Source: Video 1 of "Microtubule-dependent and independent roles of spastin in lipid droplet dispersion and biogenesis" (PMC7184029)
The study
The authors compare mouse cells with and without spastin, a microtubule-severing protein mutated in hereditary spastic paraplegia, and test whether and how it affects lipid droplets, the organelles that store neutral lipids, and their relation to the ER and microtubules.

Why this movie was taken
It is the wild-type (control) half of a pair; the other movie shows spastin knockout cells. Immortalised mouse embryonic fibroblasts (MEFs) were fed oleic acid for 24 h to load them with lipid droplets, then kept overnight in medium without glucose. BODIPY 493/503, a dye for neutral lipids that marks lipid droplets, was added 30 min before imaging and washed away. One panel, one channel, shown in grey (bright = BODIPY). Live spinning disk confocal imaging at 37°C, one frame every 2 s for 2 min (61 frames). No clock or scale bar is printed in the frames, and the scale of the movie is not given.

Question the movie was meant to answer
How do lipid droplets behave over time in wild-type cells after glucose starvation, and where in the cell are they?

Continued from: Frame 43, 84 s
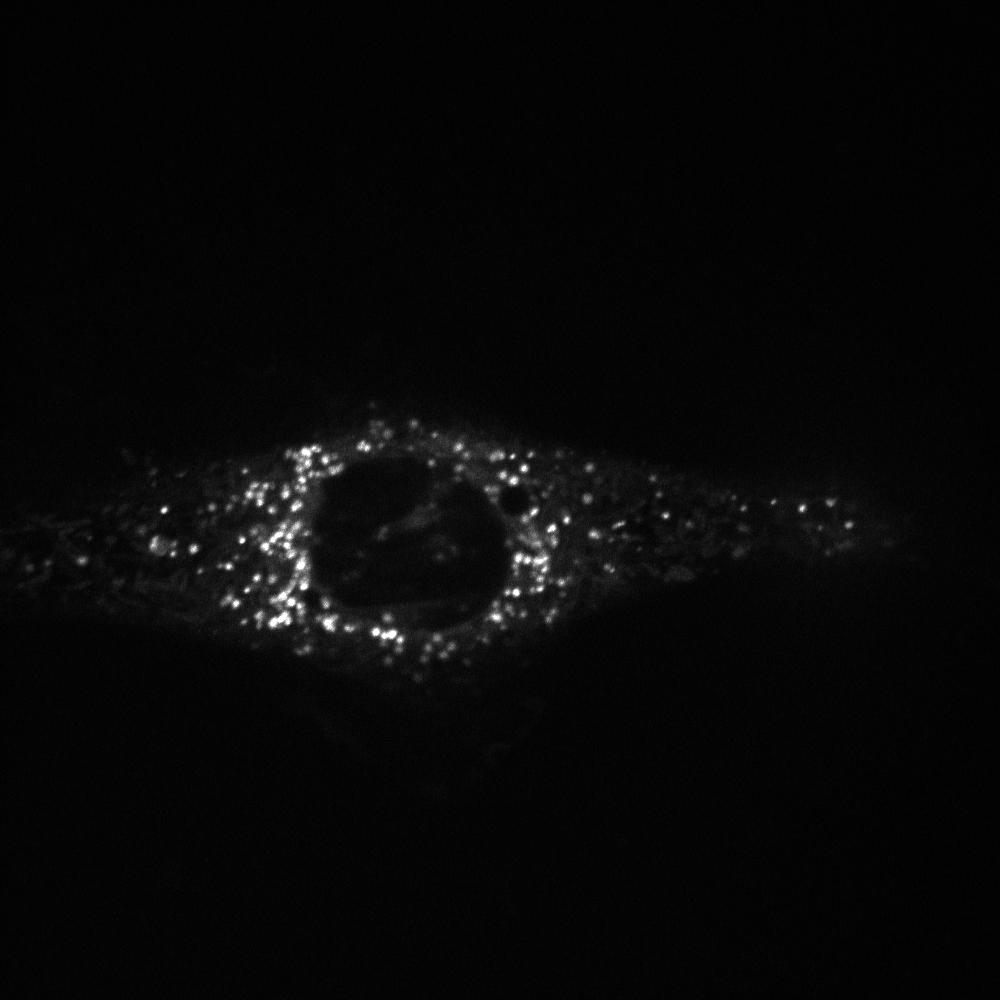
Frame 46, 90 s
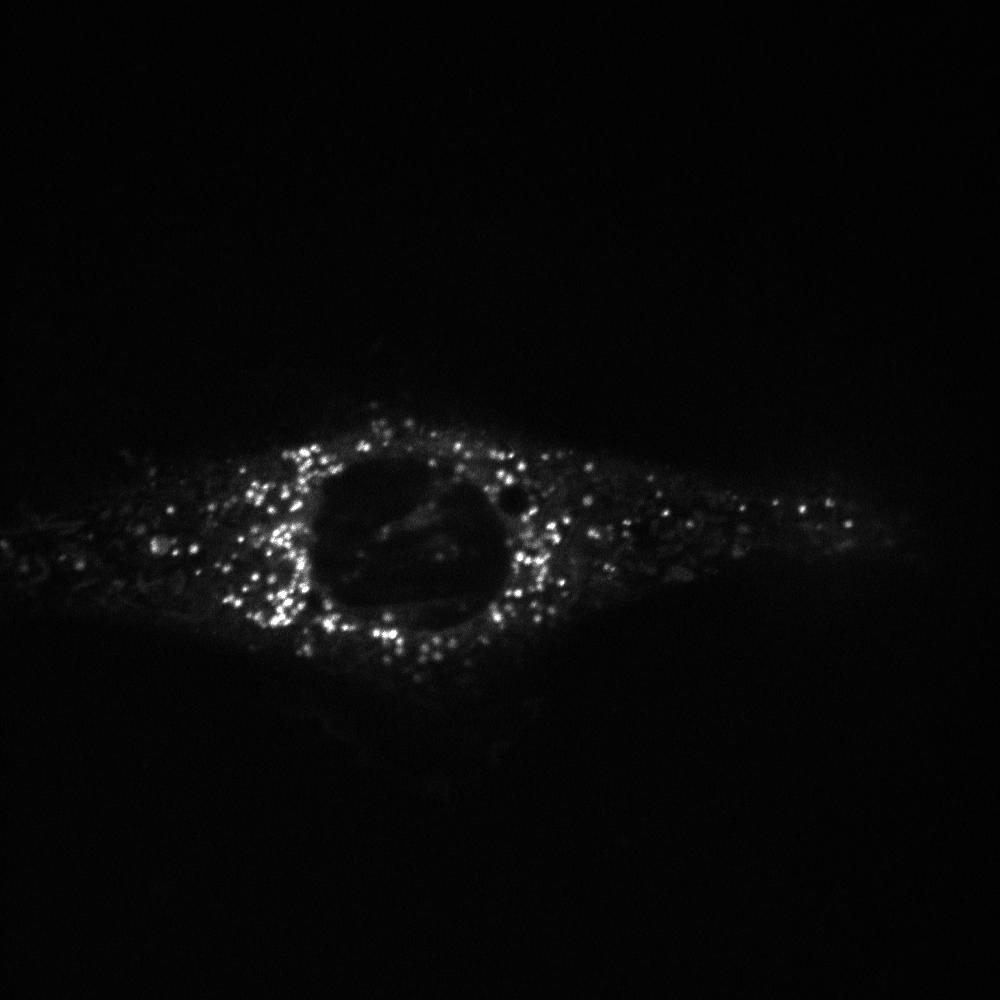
Anchoring still dominates, but the bright outlying droplet in the arm beside the dense collar, which had drifted slightly outward, now moves back toward the nucleus. It covers about a droplet width in 6 s, roughly half of it in the first 2 s, while the droplets around the nearby large, weakly stained body barely move. The droplet farther out, which made the long outward run and then reversed, now holds its site. A small return like this fits opposing kinesin and dynein pulls, or an ER tether recoiling after being stretched; with neither labelled, I cannot choose. Two droplets in this arm have now reversed, which argues against steady outward carriage by kinesin alone.

Along the nuclear flank, the curved file thins at 88–90 s and its lower end separates into distinct droplets, confirming close packing rather than fusion. The cluster above it meanwhile draws into a tighter group. The nuclear streaks and most outlying droplets stay sharp, so this is mainly local rearrangement rather than a large focus shift. The outermost droplets of the opposite arm still hold their sites.

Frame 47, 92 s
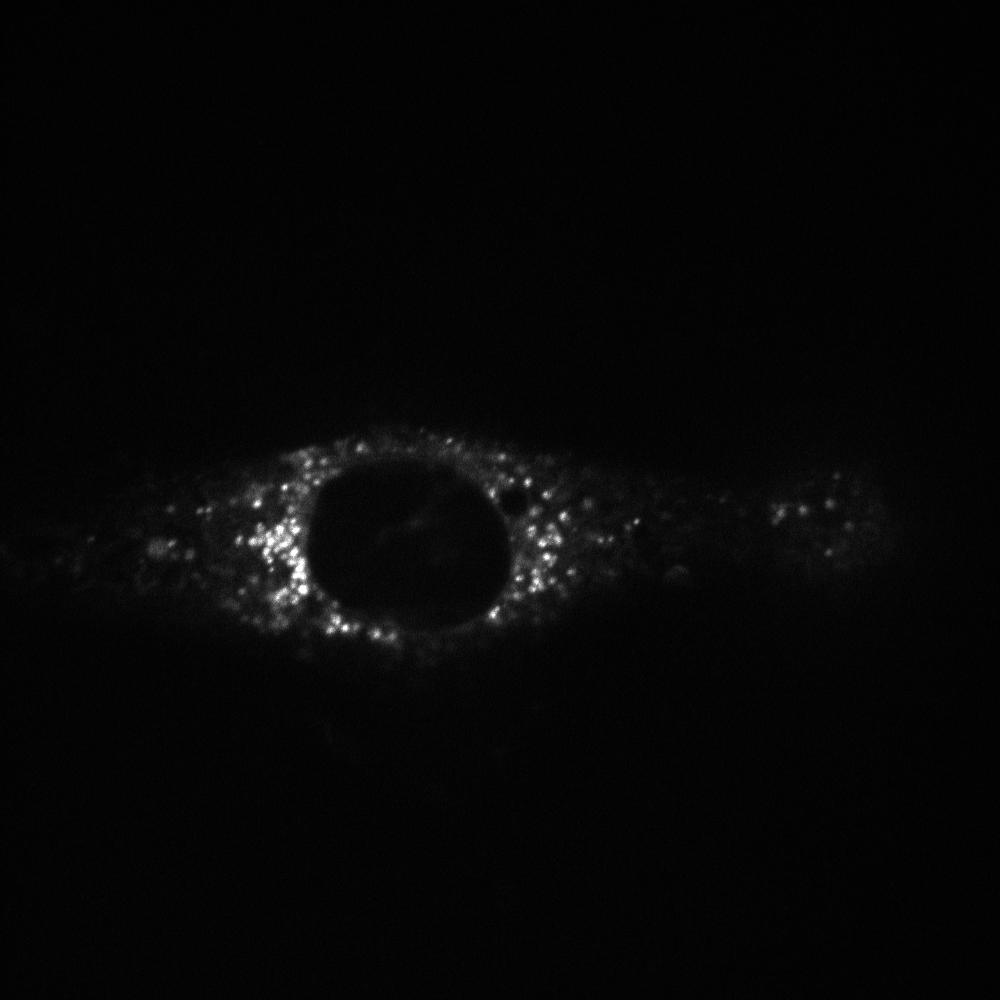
The droplet store has probably not moved. The optical section has jumped to another depth, as at 10 s, because within 2 s the droplets and faint strands in both arms dim together and the streaks over the nucleus almost vanish. Neither lipolysis nor transport would act across the whole cell so quickly.

The new section shows how the store is arranged in depth. The nucleus now has a smooth, oval outline, and the cytoplasm around it looks narrower, so this plane probably cuts higher through the cell, above most of the thin arms. Even here, droplets pack against the nuclear flank, with fewer on the opposite side and beneath it. The perinuclear collar therefore extends through more than one layer, while much of the arm population is confined to the usual plane. An exception is a small group that appears beside the outermost droplets of the narrow arm, as one did at 10 s, so that arm also holds some droplets at this depth.

The dense group again appears at this depth, now largely as separate round droplets, which supports crowding over fusion. Collar droplets cannot be matched across the jump, but the weakly stained body and the outlying droplets near it persist as blurs at nearly the same sites.

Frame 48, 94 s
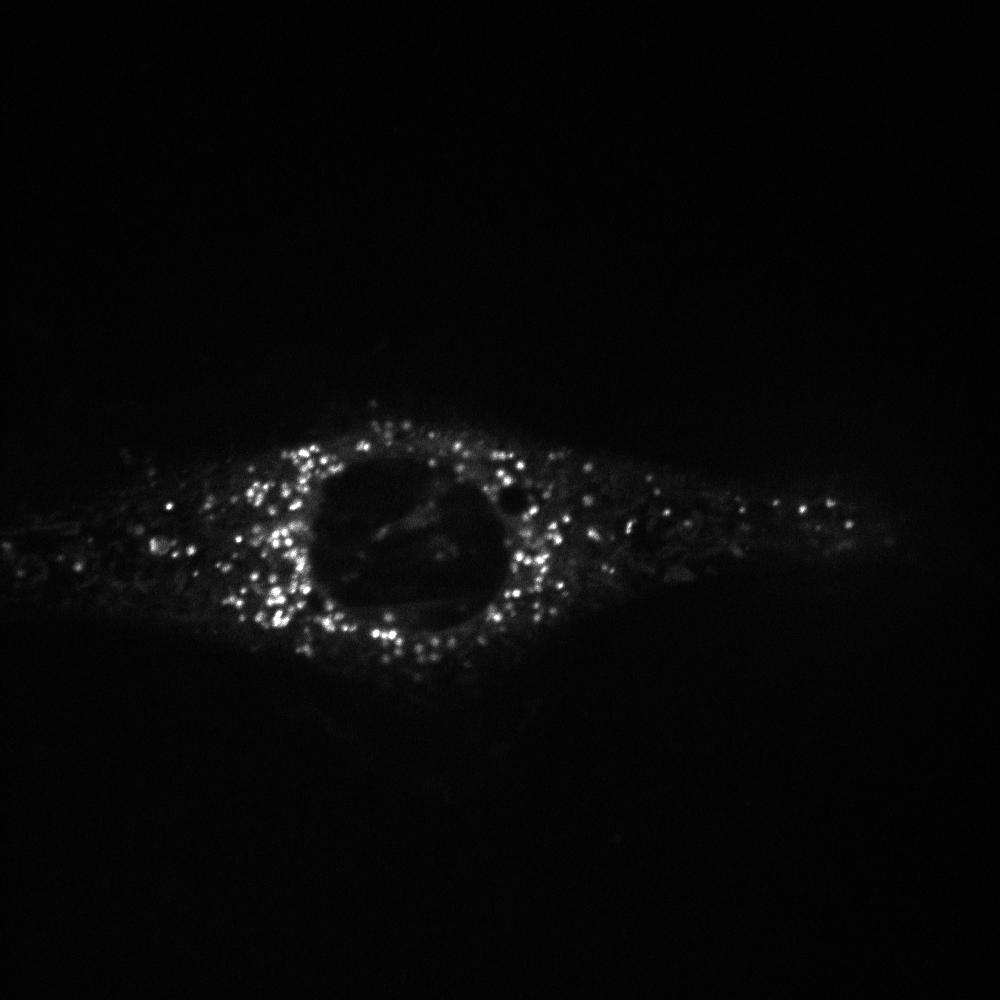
The store itself has not changed; the focus has returned to the earlier plane, and within 2 s the droplets in both arms, the faint curled strands among them and the streaks over the nucleus all come back. Two brief excursions with recovery now make release or refilling of lipid an implausible explanation for either.

The outermost droplets of the narrow arm reappear at nearly the sites of their blurred images at 92 s, as do the weakly stained body and its neighbours in the other arm, so these positions remain anchored. Nearer the nucleus in the narrow arm, several small droplets now lie overlapped as one elongated spot. Beside the nucleus, the compact stack gives way to more widely spaced droplets and small clusters, and droplets return beneath it, so the collar differs from layer to layer. The vacuole stays dark in both planes, so it spans more depth than a droplet.

A faint sheet again edges the lower nucleus as the streaks return, as it did before the jump, which fits a plane grazing a folded nuclear envelope, although membrane-lined channels entering the nucleus could look similar.

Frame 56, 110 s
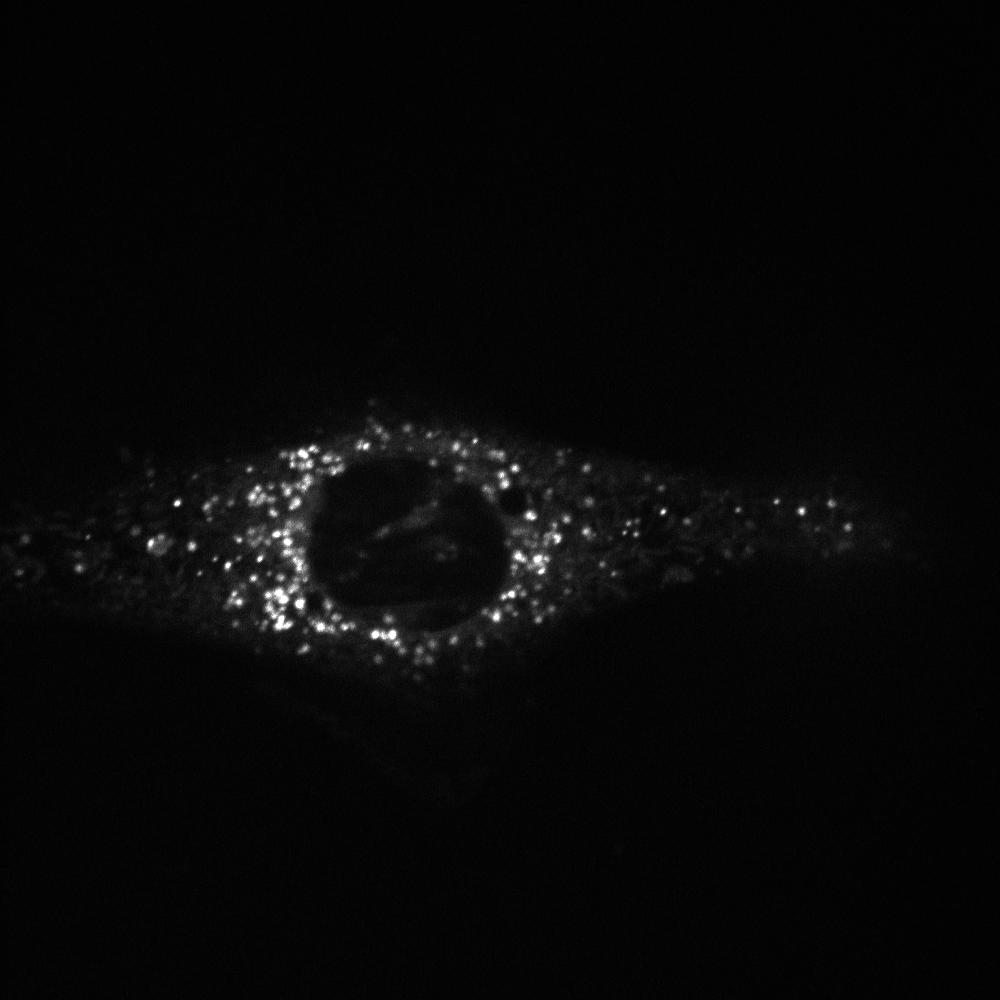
Anchoring still dominates, but the bright outlying droplet on the collar side, the one that moved back at 90 s, takes another short step toward the nucleus. It covers nearly two droplet widths between 100 and 106 s, then stops. This second move in the same direction fits brief dynein pulling better than jostling, though a retracting ER tether remains possible. The droplet that ran outward earlier stays farther out, shifting back and forth by about a droplet width, and the outermost droplets of the narrow arm keep their sites.

A small droplet that had stayed close beside the large, weakly stained body draws against it by 104 s and is not separate afterwards; by 106 s a spot shows at another point on the rim. The droplet could be overlapping, docked or out of plane, and the rim spot could be it or another droplet already touching there; uptake, as in lipophagy, is not shown. In the opposite arm, an elongated spot resolves into several tiny ones by 108–110 s, probably clustered droplets drifting apart rather than one dividing.

The lower collar cluster opens by 100–102 s, compacts at 104 s, then loosens into a ring-like group, again favouring reversible crowding over fusion.

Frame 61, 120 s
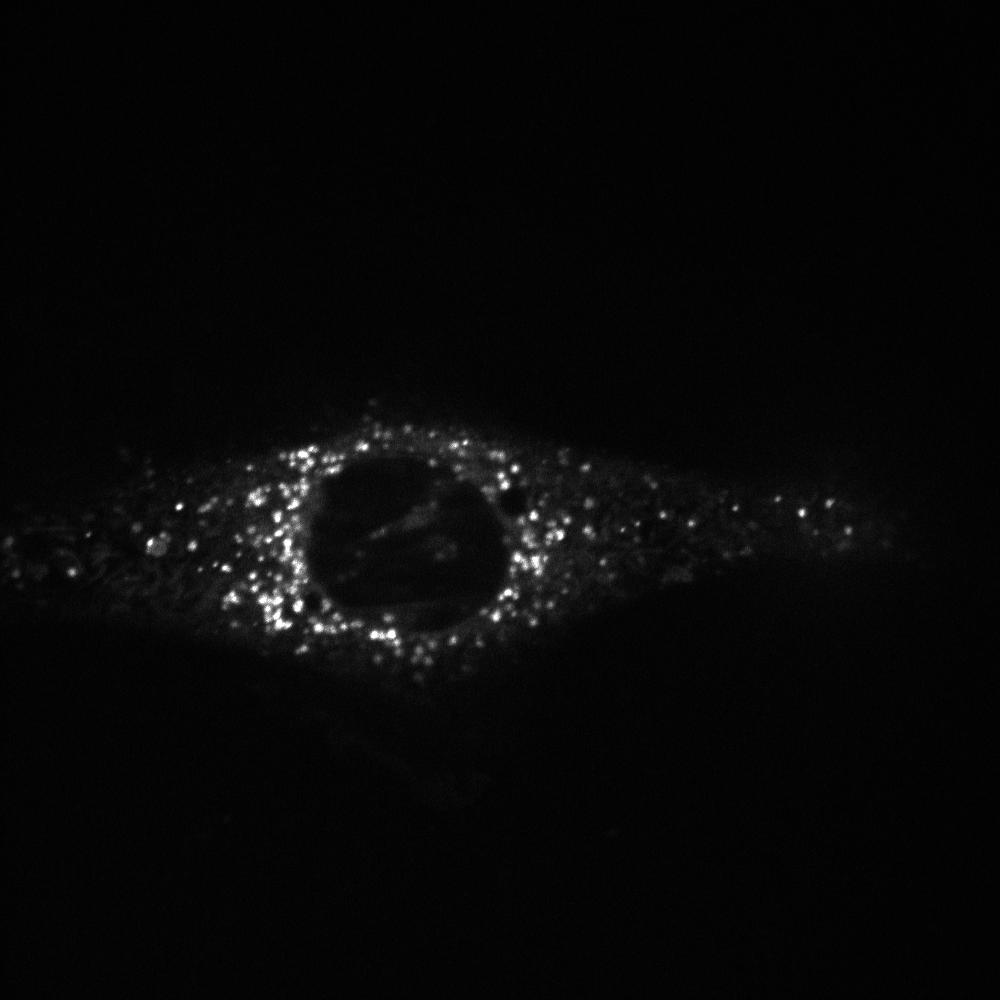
The store ends the movie as it began: dense around the nucleus, sparse along the arms and mostly confined. Farther out in the collar-side arm, the droplet that made the long outward run creeps outward by about one more droplet width, too slowly for a sustained kinesin run, so a tethered load or a moving ER strand is as likely. The bright droplet that stepped inward stays nearer the nucleus, and the outermost droplets of the opposite arm barely move.

Nearer the nucleus, two small droplets and a larger one, already close together, fall into a short row by 118–120 s. The lower collar cluster changes from a ring into ladder-like files, still without clear fusion. The weakly stained body keeps the bright cap it has had throughout and the newer spot on its rim, favouring docking or overlap over uptake.

Over two minutes, local, reversible moves bring no visible net dispersal or gathering. A typical droplet shifts by only about half its width in 20 s, and roughly one in six shifts by more than a full width. In other starved fibroblasts, 15–20% of droplets change position within a minute (PMC4446796). Overnight redistribution could be too slow to see here, and spastin's role needs the knockout comparison.

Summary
This wild-type fibroblast stores oleic acid as neutral lipid in many separate droplets, which ER contacts and crowding probably hold while microtubule motors or moving ER shift some of them. At 0 s the droplets form a dense collar around the nucleus and thin out along both arms, and this layout lasts to 120 s. Most outlying droplets keep their sites. One on the denser collar's side pauses, then runs outward around 32–42 s and 50–60 s, lies about nine droplet widths from its start by 68 s, and makes a short excursion out and back at 70–84 s. A different, brighter droplet nearer the nucleus steps inward around 84–90 s and 100–106 s. Collar droplets pack and loosen within seconds (compact at 56 s, open by 62 s, a curved file at 82–84 s) with no clear fusion. BODIPY signal in the collar nearly doubles over the first minute and then levels off; the haze rises too, so dye loading, illumination or focus is more likely than new lipid. Focal excursions at 10 and 92 s, and a smaller one at 66 s, are not lipid loss. The two larger ones show that the collar spans more than one layer.

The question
The movie answers the question partly. Location is clear for this cell: after starvation, droplets are concentrated around the nucleus, more heavily on one side, with a sparse population reaching far along both arms (0, 26, 68, 120 s). The 92 s section shows that perinuclear packing extends to another depth. Behaviour is fairly clear: a typical droplet shifts about half its width in 20 s, roughly one in six shifts more than a full width, a few make short, intermittent and sometimes reversing moves, and clusters re-sort without net dispersal or gathering. In the paired knockout movie, droplets are fewer and shift about half as far in 20 s, assuming equal scale, so this cell is the more mobile of the two. What holds or drives the droplets remains unknown, because ER and microtubules are unlabelled. One cell per genotype over two minutes cannot show whether starvation caused this layout or what spastin contributes.

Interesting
First, a small droplet draws against a large, weakly stained body in the arm by 104 s, and a new spot sits on that body's rim from 106 to 120 s; a bright cap has been there since the start. This could be docking before lipophagy, or simple overlap; confidence is low. LAMP1 and perilipin labels in z-stacks, with lysosomal inhibition, would test it.

Second, weak streaks cross the nucleus at 0, 26, 68 and 120 s but nearly vanish at 10 and 92 s. They are probably folds or channels of the nuclear envelope containing lipid-rich membrane; confidence is moderate that they lie near the nuclear surface. Lamin and ER markers in z-stacks would separate folds from channels.

Third, one outlying droplet ends about ten droplet widths from its start, while its bright neighbours end within one or two of theirs. It may have lost a tether or gained active motors; confidence is high for the unequal mobility, low for its cause. Tracking droplets with ER and microtubule labels, then adding nocodazole or dynein inhibitor, would distinguish these.

